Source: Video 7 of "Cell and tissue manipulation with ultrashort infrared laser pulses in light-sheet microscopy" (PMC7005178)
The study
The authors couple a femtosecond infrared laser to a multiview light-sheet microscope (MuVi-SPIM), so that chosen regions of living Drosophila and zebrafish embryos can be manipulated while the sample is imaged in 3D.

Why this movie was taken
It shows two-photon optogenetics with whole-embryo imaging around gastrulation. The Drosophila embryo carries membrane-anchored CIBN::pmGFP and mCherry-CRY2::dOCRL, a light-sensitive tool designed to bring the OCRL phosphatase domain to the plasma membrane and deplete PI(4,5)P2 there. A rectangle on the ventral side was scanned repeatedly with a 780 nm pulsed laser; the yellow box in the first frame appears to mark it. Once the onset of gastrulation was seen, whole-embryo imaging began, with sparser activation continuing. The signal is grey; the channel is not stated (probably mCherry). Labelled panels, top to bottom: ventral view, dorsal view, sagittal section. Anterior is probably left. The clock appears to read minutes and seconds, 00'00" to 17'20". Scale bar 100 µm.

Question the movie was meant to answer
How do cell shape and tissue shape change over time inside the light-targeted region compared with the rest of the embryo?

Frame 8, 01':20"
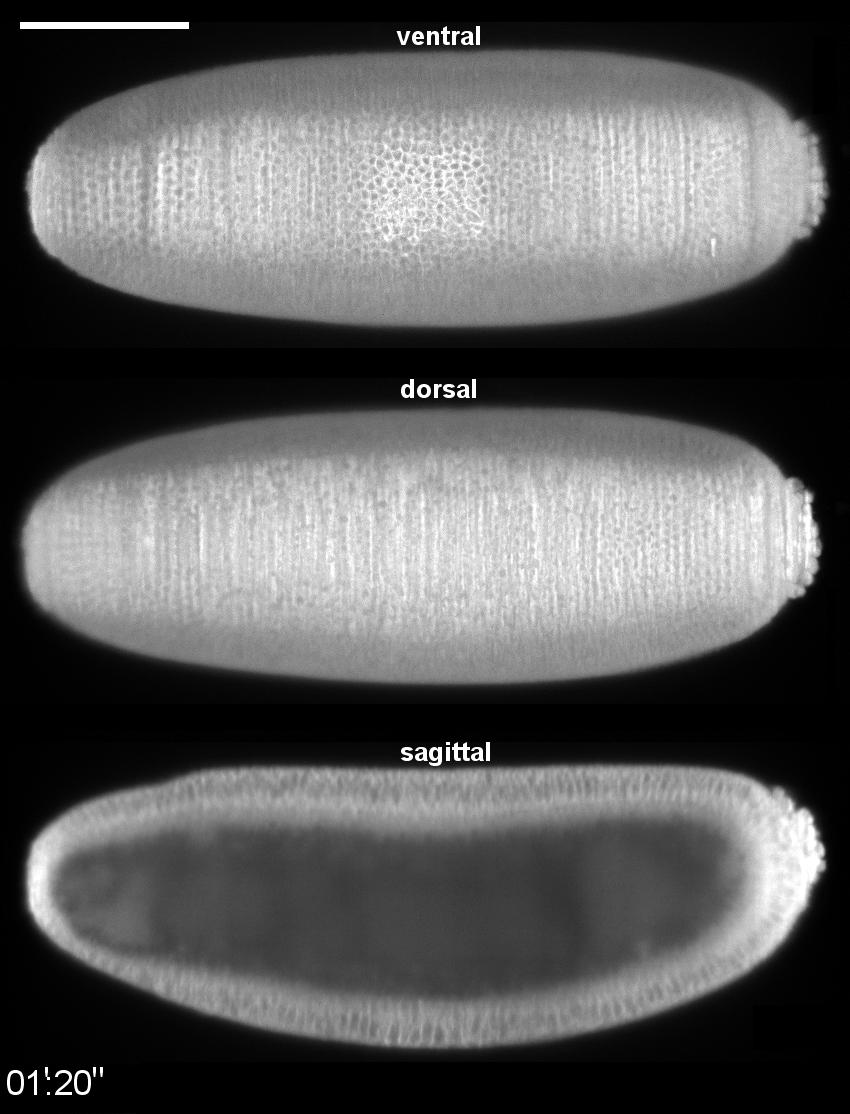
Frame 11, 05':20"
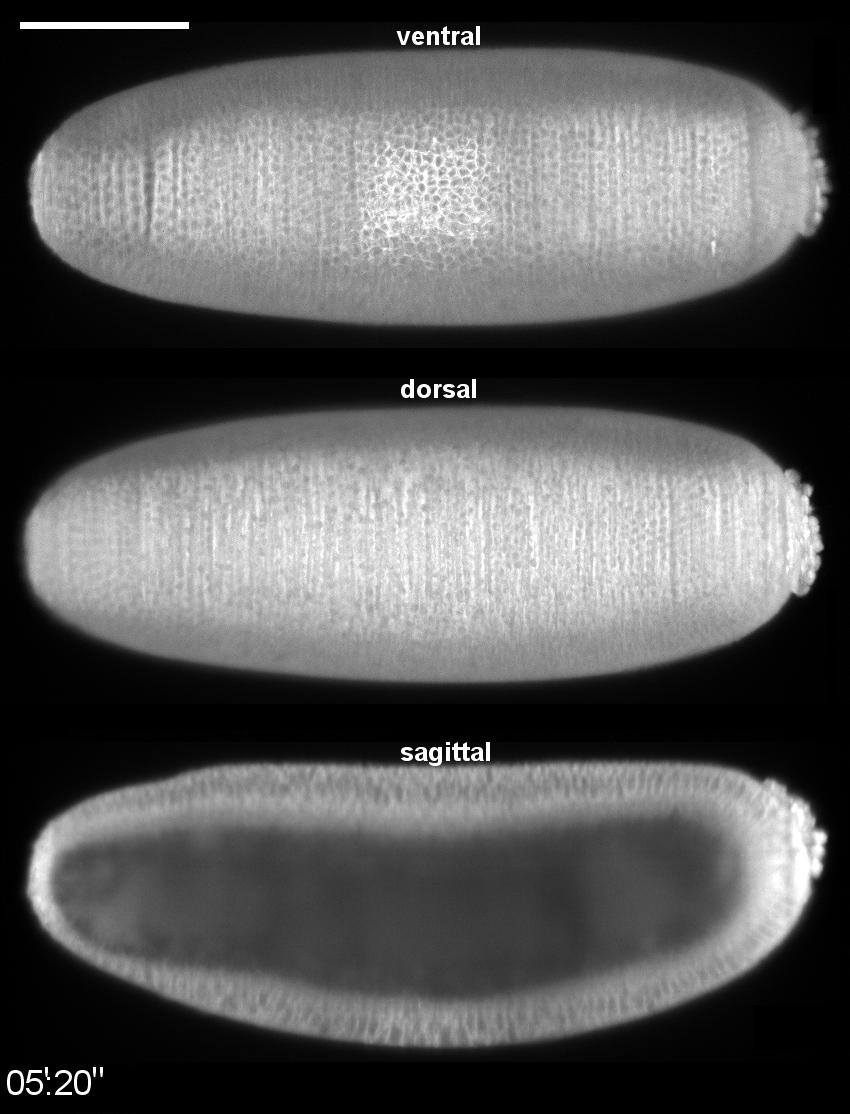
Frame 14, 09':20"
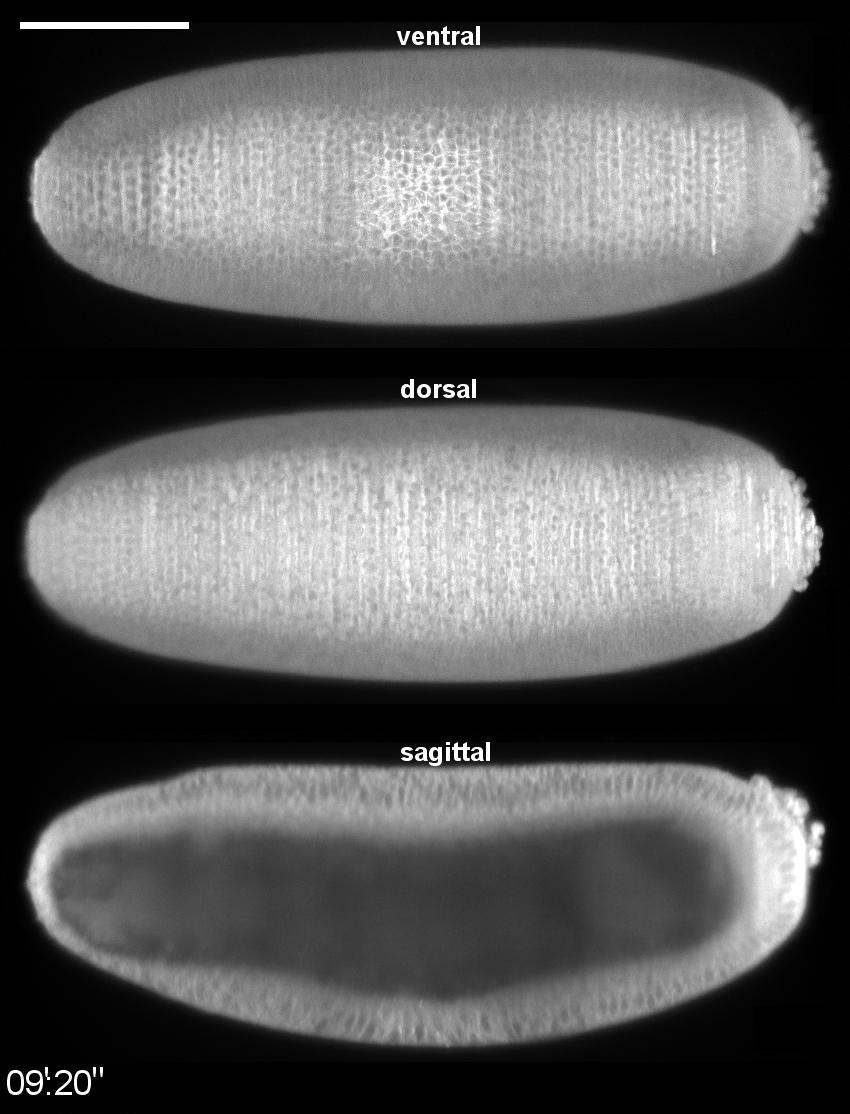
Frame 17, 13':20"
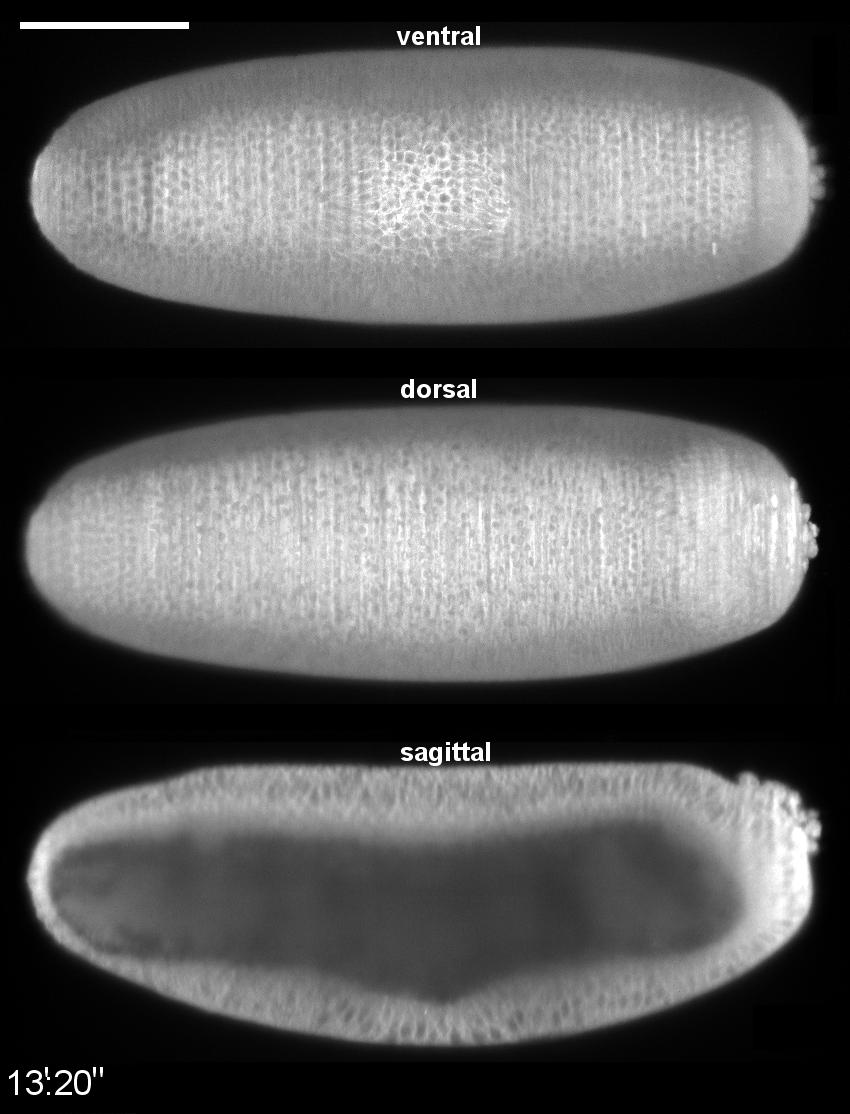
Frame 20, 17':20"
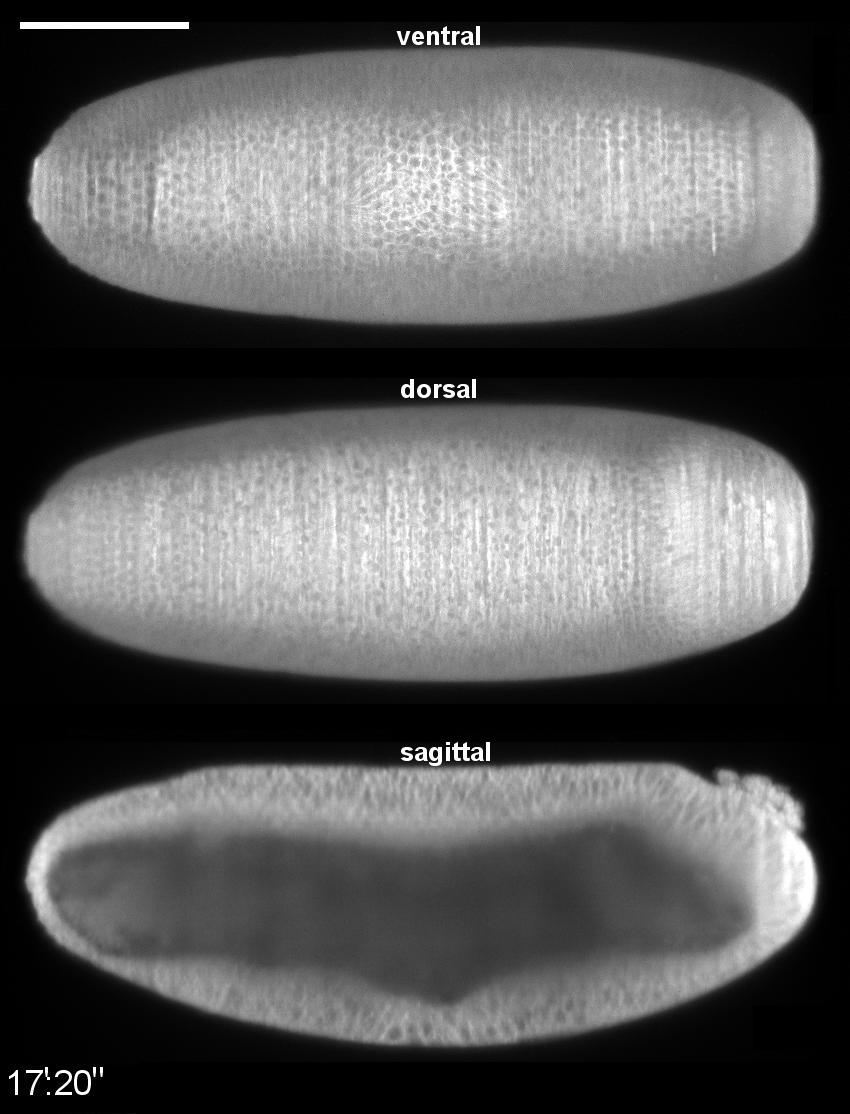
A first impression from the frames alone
Cell height falls gradually toward the middle of the patch, giving a V instead of a flat-bottomed trough. Seen: phosphatase recruitment at the surface ends within a cell or two, but the basal surface slopes over a much longer distance to one sharp low point near the middle of the patch, sharpening from about 10'40". If lipid depletion alone set cell height, a step at each border would be expected. Inference: treated cells differ according to their distance from the contracting neighbours, so height spreads mechanically through the sheet. Alternatives are deeper or stronger activation at the centre, or basal blur in the section.

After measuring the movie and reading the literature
Light-silenced cells thin most near patch centre
In one fly embryo where light blocked contraction in a patch of belly cells, the cell sheet became thinnest near the patch centre and thicker toward both edges; the patch was stretched, but the thinnest point also lies where the light treatment was strongest, so the cause of the grading is open.

The test that would settle this finding cannot be run here: one embryo, one section, and an activation profile that is itself uneven. What follows separates what is seen from what is not tested.

A patch of ventral cells is prevented by light from contracting while cells in front and behind contract and lengthen. The first reader saw the sheet thin toward one low point in the patch and argued that, since the phosphatase border is sharp, height must spread mechanically.

The shape is real. The sheet is about 29 µm thick everywhere around the patch at frame 1. By frame 20 it is 24.3 µm at the centre, 29.0 µm in the anterior inner patch, 31.4 µm at the posterior inner border and 35-39 µm in the neighbours. Of 12 tracked intervals, 3 shorten, all in the inner patch. The low point is threshold-independent in 4 of 4 frames and survives measurement along tilted cells. It is asymmetric, with an anterior shelf, and a shallow dip exists from frame 8. A V beats a blurred step in 6 of 7 printed time points, but only slightly, and the GFP section in Fig. 5e looks rounder.

The sharp-border premise fails: recruitment and height edges have similar widths, and recruitment is 15-25% stronger at the centre. Height follows recruitment at r = -0.97, close to the condition the first reader set as refuting.

Stretch is visible. The patch extends along the embryo axis by 27% apically, 16% at mid-depth and 10% basally, and the 3 most stretched intervals are the only ones that shorten. Border cells lean with apices outward. But stretch does not account for the V: it is a plateau across the inner patch, its apical maximum lies on the anterior shelf where height hardly changed, it over-predicts shortening, and its sign is wrong in 3 of 12 intervals. Section area also grows by 14%, so tissue enters from out of plane. Movie 6 shows no central peak in cell area. Stretch and recruitment correlate at 0.92, so they cannot be separated.

The most likely account is stretching of a passive patch whose thinnest point is helped by strongest activation. That neighbours do the pulling is inferred, in line with Guglielmi et al. 2015 (PMC4683098), who reported surface stretching with this tool. The source paper states failure to elongate and prints the trough without a profile. What is left as new is the depth profile in a single embryo.

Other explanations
1. Activation strength alone sets the profile (about 20%). For: height follows recruitment at r = -0.97 over 12 intervals, at least as well as it follows strain (0.93), and the recruitment maximum lies at the low point. Within the patch r is negative in 7 of 7 frames (-0.38 to -0.92). Against: lateral contrast in the section does not follow height consistently (r -0.46 to +0.47); contrast may also change with focus and packing. Strain and recruitment correlate at 0.92, so they cannot be separated.
2. Mechanics alone, with height set by distance to the contracting neighbours, the first reader's reading (about 15%). For: strain and fanned cells. Against: broad strain plateau, shelf mismatch, and recruitment following height, which comes close to the stated refuting condition.
3. Basal blur or oblique section (about 5%). Against: flat frame 1 with the same optics, threshold independence, trough in the GFP channel. Blur and 20-35 degree tilt may exaggerate the slope.
4. Yolk pressure or basal inflow from lengthening neighbours (about 5%). Not tested.

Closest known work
Nearest: PMC4683098 (Guglielmi 2015, opened): same dOCRL tool and local patches in the ventral furrow. Strongly inhibited cells elongate along the a-p axis, interpreted as pulled by hyper-constricted neighbours. Same: surface stretch. Left as new: the depth profile (central shortening, apical strain above basal, fanned cells) in one embryo; its figures were not viewed and a search for basal or apical-basal terms gave no match.
PMC6276872 (Krueger 2018, opened): different perturbation (basal RhoGEF2 in half the embryo); activated cells lengthen less, volume conserved; no height-versus-border profile in passages read.
PMC8896829 (opened): confined Opto-Rho1DN blocks constriction locally; separately, flanking cells are apically stretched by constricting ones.
PMC9187723 (opened): furrow mechanics and mid-sagittal flattening; no dOCRL patch profile in passages read.

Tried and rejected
Threshold artefact: rejected, low unchanged in 4 of 4 frames.
Tilt as the whole cause: rejected, axis-traced lengths keep the central low, though traces near x260-320 and some frame-20 traces are unstable.
Blurred step: slightly worse than V in 6 of 7 printed time points, not excluded.
Sharp recruitment edge: rejected by matched widths; the first script for this failed and was replaced.
Strain peak at the low point: I first read it so; rejected on recheck of a check (apical peak lies on the anterior shelf).
Movie 6 watershed: median cell area for x220-460 rises from about 35-38 to 44-53 µm2 with no clear centre-to-border gradient, which gives no support to a central stretch peak.

